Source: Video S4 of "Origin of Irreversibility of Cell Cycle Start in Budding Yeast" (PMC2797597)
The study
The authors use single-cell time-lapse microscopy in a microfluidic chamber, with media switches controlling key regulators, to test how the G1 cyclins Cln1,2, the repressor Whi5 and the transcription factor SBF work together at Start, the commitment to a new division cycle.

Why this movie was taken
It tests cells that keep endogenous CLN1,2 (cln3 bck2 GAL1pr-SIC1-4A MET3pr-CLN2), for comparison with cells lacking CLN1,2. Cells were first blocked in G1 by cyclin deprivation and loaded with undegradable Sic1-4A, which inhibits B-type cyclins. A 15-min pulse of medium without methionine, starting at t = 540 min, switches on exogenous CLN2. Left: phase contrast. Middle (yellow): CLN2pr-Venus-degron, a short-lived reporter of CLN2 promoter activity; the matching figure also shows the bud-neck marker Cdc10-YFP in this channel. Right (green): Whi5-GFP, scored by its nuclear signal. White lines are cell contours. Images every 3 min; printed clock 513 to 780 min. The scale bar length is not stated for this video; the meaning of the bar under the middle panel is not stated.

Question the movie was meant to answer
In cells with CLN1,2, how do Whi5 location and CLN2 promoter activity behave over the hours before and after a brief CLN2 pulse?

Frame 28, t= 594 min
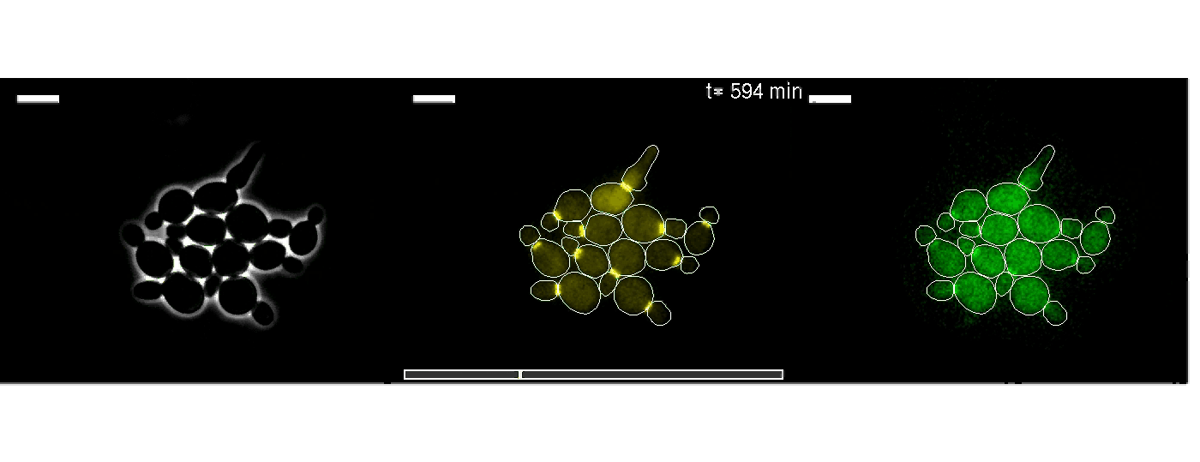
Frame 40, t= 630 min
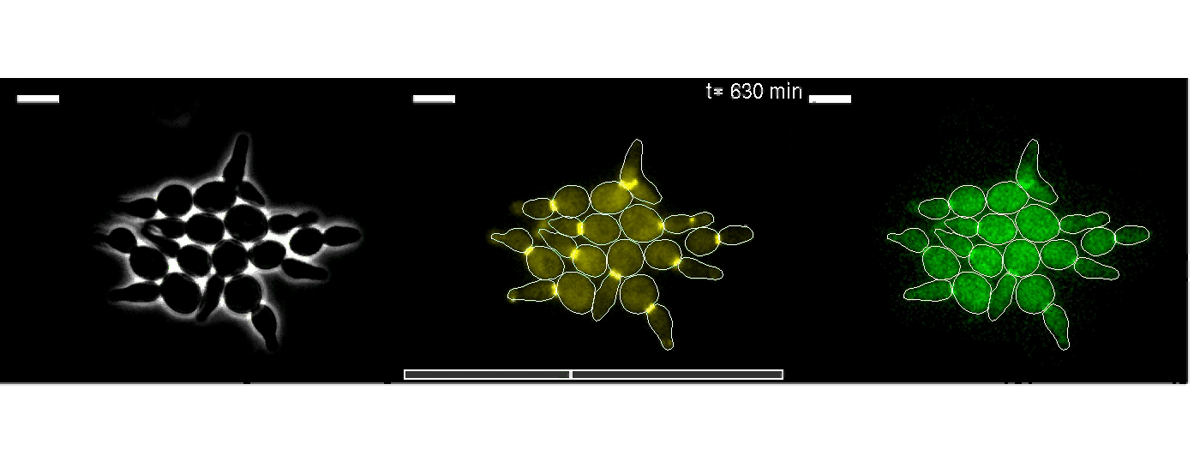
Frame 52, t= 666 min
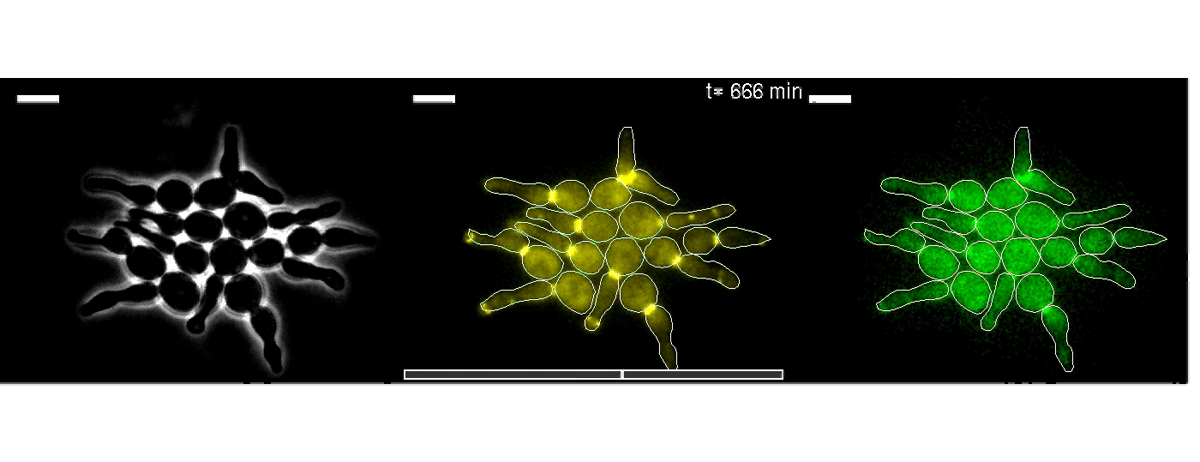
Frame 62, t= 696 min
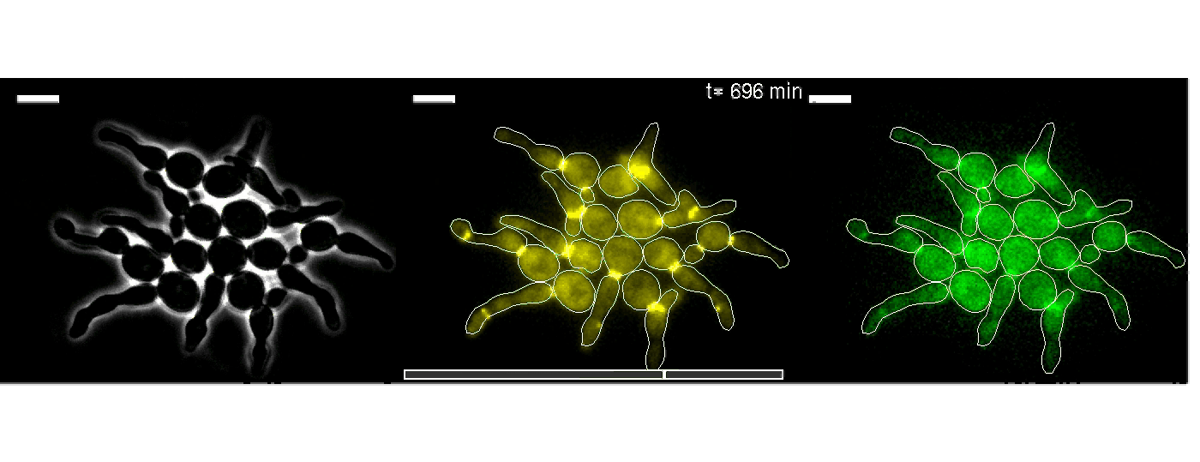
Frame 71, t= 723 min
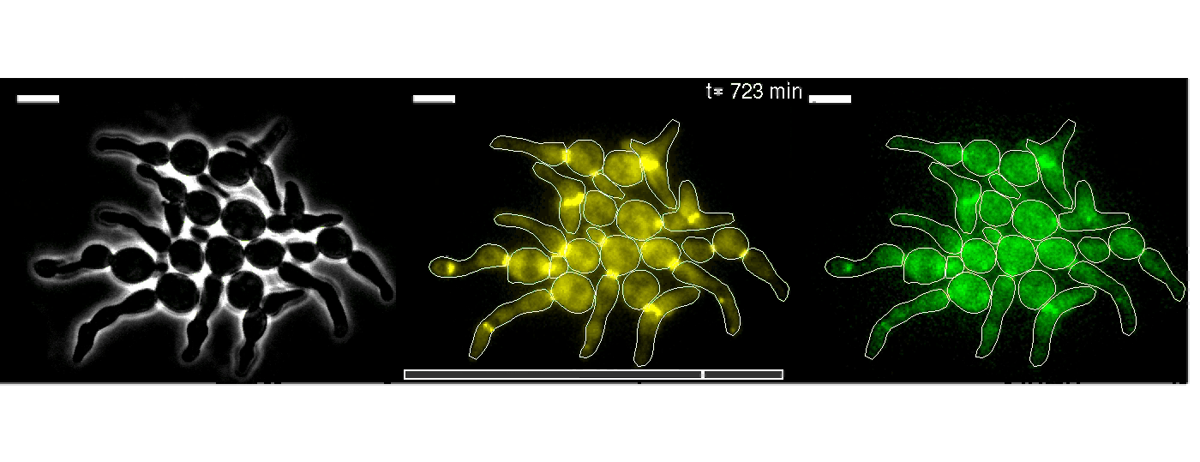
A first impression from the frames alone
A stationary Cdc10 spot persists for about an hour, then becomes a branch site. A Cdc10 spot appears in this bud at about 627 min and stays behind as the tip grows on. A second spot appears nearer the tip from about 648 min but becomes weak. By 687 the older spot has become a bright bar, and by 696 a side branch stands beside it, which later lengthens into an arm. Septins normally mark a site shortly before budding. Inference: a septin assembly may act as a dormant positional memory that a later polarity pulse can reactivate.

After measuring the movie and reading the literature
One side bud forms at an older septin spot
In one yeast cell held before DNA replication, a septin spot left where the bud had re-budded at its tip stayed for about an hour and a side bud then grew beside it, but 10 of 11 such spots followed grew no branch and three other new buds arose where no septin had been seen, so this does not show that septins store a position.

What could not be tested comes first: no landmark protein, mutant or ablation is available, so cause is untested. The one countable rule, that an in-bud septin focus predicts a branch, went against memory: 1 of 11.

Yeast with stable Sic1 cannot use B-type cyclins and keep budding without dividing. In Video S4 the bud of the large upper-right mother re-buds at its own tip at 618-621 min; phase shows a knob and constriction, with a Cdc10 focus at it. The reader's spot is therefore best read as septin at a pseudo-neck.

The observation holds for this one bud. The focus keeps its position while the tip grows away, and is found in every frame to 687 min. A focus nearer the tip lasts from 639 to about 678 min and fades. From 675 the older one enlarges, and a side knob appears at 684-687, 0.8-2.3 px from it along the bud axis. The bar then has two lobes, one at the old position and one on the branch side. Two one-frame dips, at 642 and 672 min, are not general loss of focus, because primary necks do not share them; both spots in this bud do, so the cause is local.

The interpretation is only partly supported. Old septin was there and the branch formed beside it. But a random point on the bud lies within 2 px of one of its two spots 11% of the time, and this case was chosen from 11 foci. Two other foci stayed bright to about 780 min without branching. Of 8 later buds listed by eye, 5 lay beside existing septin; 3 arose on mothers where none was seen, after new septin assembled shortly before. Old septin is neither sufficient nor required. Axial-type placement remains a fair reading of this event, at about even odds.

In Video S3 about 8 buds re-bud at their tips with Cdc10 bars and none branches there. Video S1 frames show only ordinary necks.

The source paper pictures this same cell in Figure 4B, arrows on the focus at 675 min and the branch base at 720 and 765 min, without discussing it in the text read. The nearest paper opened, PMC10617600, finds new septin beside the old ring in 95% of wild-type cells after division. What is left as new is one case beside a pseudo-neck without division. A fair test would count branch positions against old foci in many such cells, with and without BUD3 or BUD4.

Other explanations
1. Chance or shared geometry (0.4). A random point on the 72-76 px bud falls within 2 px of the proximal spot 5% of the time, of either spot 11%; within 4 px, 11% and 22%. The case was chosen afterwards and 11 foci were followed, so one match is not surprising. The constriction itself, or the nucleus, could set the site. Against: 5 of 8 listed buds lie beside old septin, though that list is by eye and without a chance model.
2. General dormant septin memory (0.04). Against: 10 of 11 foci gave no branch; lower-left and far-left foci stayed bright to about 780 min without one. The bottom bud lost its focus at about 663 and branched at the primary neck.
3. Old spot lost, unrelated ring replaced it (0.06). For: the dips at 642 and 672 are not explained by general focus loss. Against: spot still detected in both frames, and the old position stays lit. The two lobes may be one oblique ring; subunit turnover cannot be judged.
4. Overlap or display artefact (below 0.03). Phase and Figure 4B both show the branch join.

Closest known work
Nearest, opened by passages: PMC10617600. In wild-type cells new septins appear next to the old septin ring (95%, n=60), through Bud3/Bud4/Axl2, Cdc42 and Cdc10. Same: existing septin beside the next site. Differs: old division site after cytokinesis. Left as new: one case beside a pseudo-neck in an undivided bud, n = 1.
- PMC3582507 (opened by passages): axial landmarks at septin rings of the previous division site; Gps1 prevents re-budding inside the old neck. Differs: after cytokinesis.
- PMC2291192 (opened by passages): septins and G1 cyclins shape bud growth; nothing on spot fate found.
- PMC2845612 (opened by passages): a foreign septin induces pseudohyphae; not spot fate.
- PMC3050797 (abstract only): Bud3 overexpression makes small septin rings about 1 um across.
- PMC3760917 (abstract only): elongated buds in cdc34-2.
From memory, not opened: periodic re-budding without B-type cyclins, and Ashbya septin rings at branches; checks did not return them.

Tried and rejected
Loose tracker jumped between foci, replaced by a gated one, whose end times are approximate (far-left track ends at 705 although the bar is visible to 780) and whose neck control failed because the seed was misplaced. First automatic knob search and bud-length measure in a check failed (they found the parent bud and the background); redone in a check. General loss of focus as the cause of the 642 and 672 dips: not supported. 'Focus predicts branch': 1 of 11. 'New buds need old septin': fails in 3 of 8 listed buds. Bar orientation too oblique and saturated to separate a branch ring from a refilled pseudo-neck ring. GFP signal at the spot not used (possible YFP bleed-through). Video S2 not opened (no Sic1-4A block).

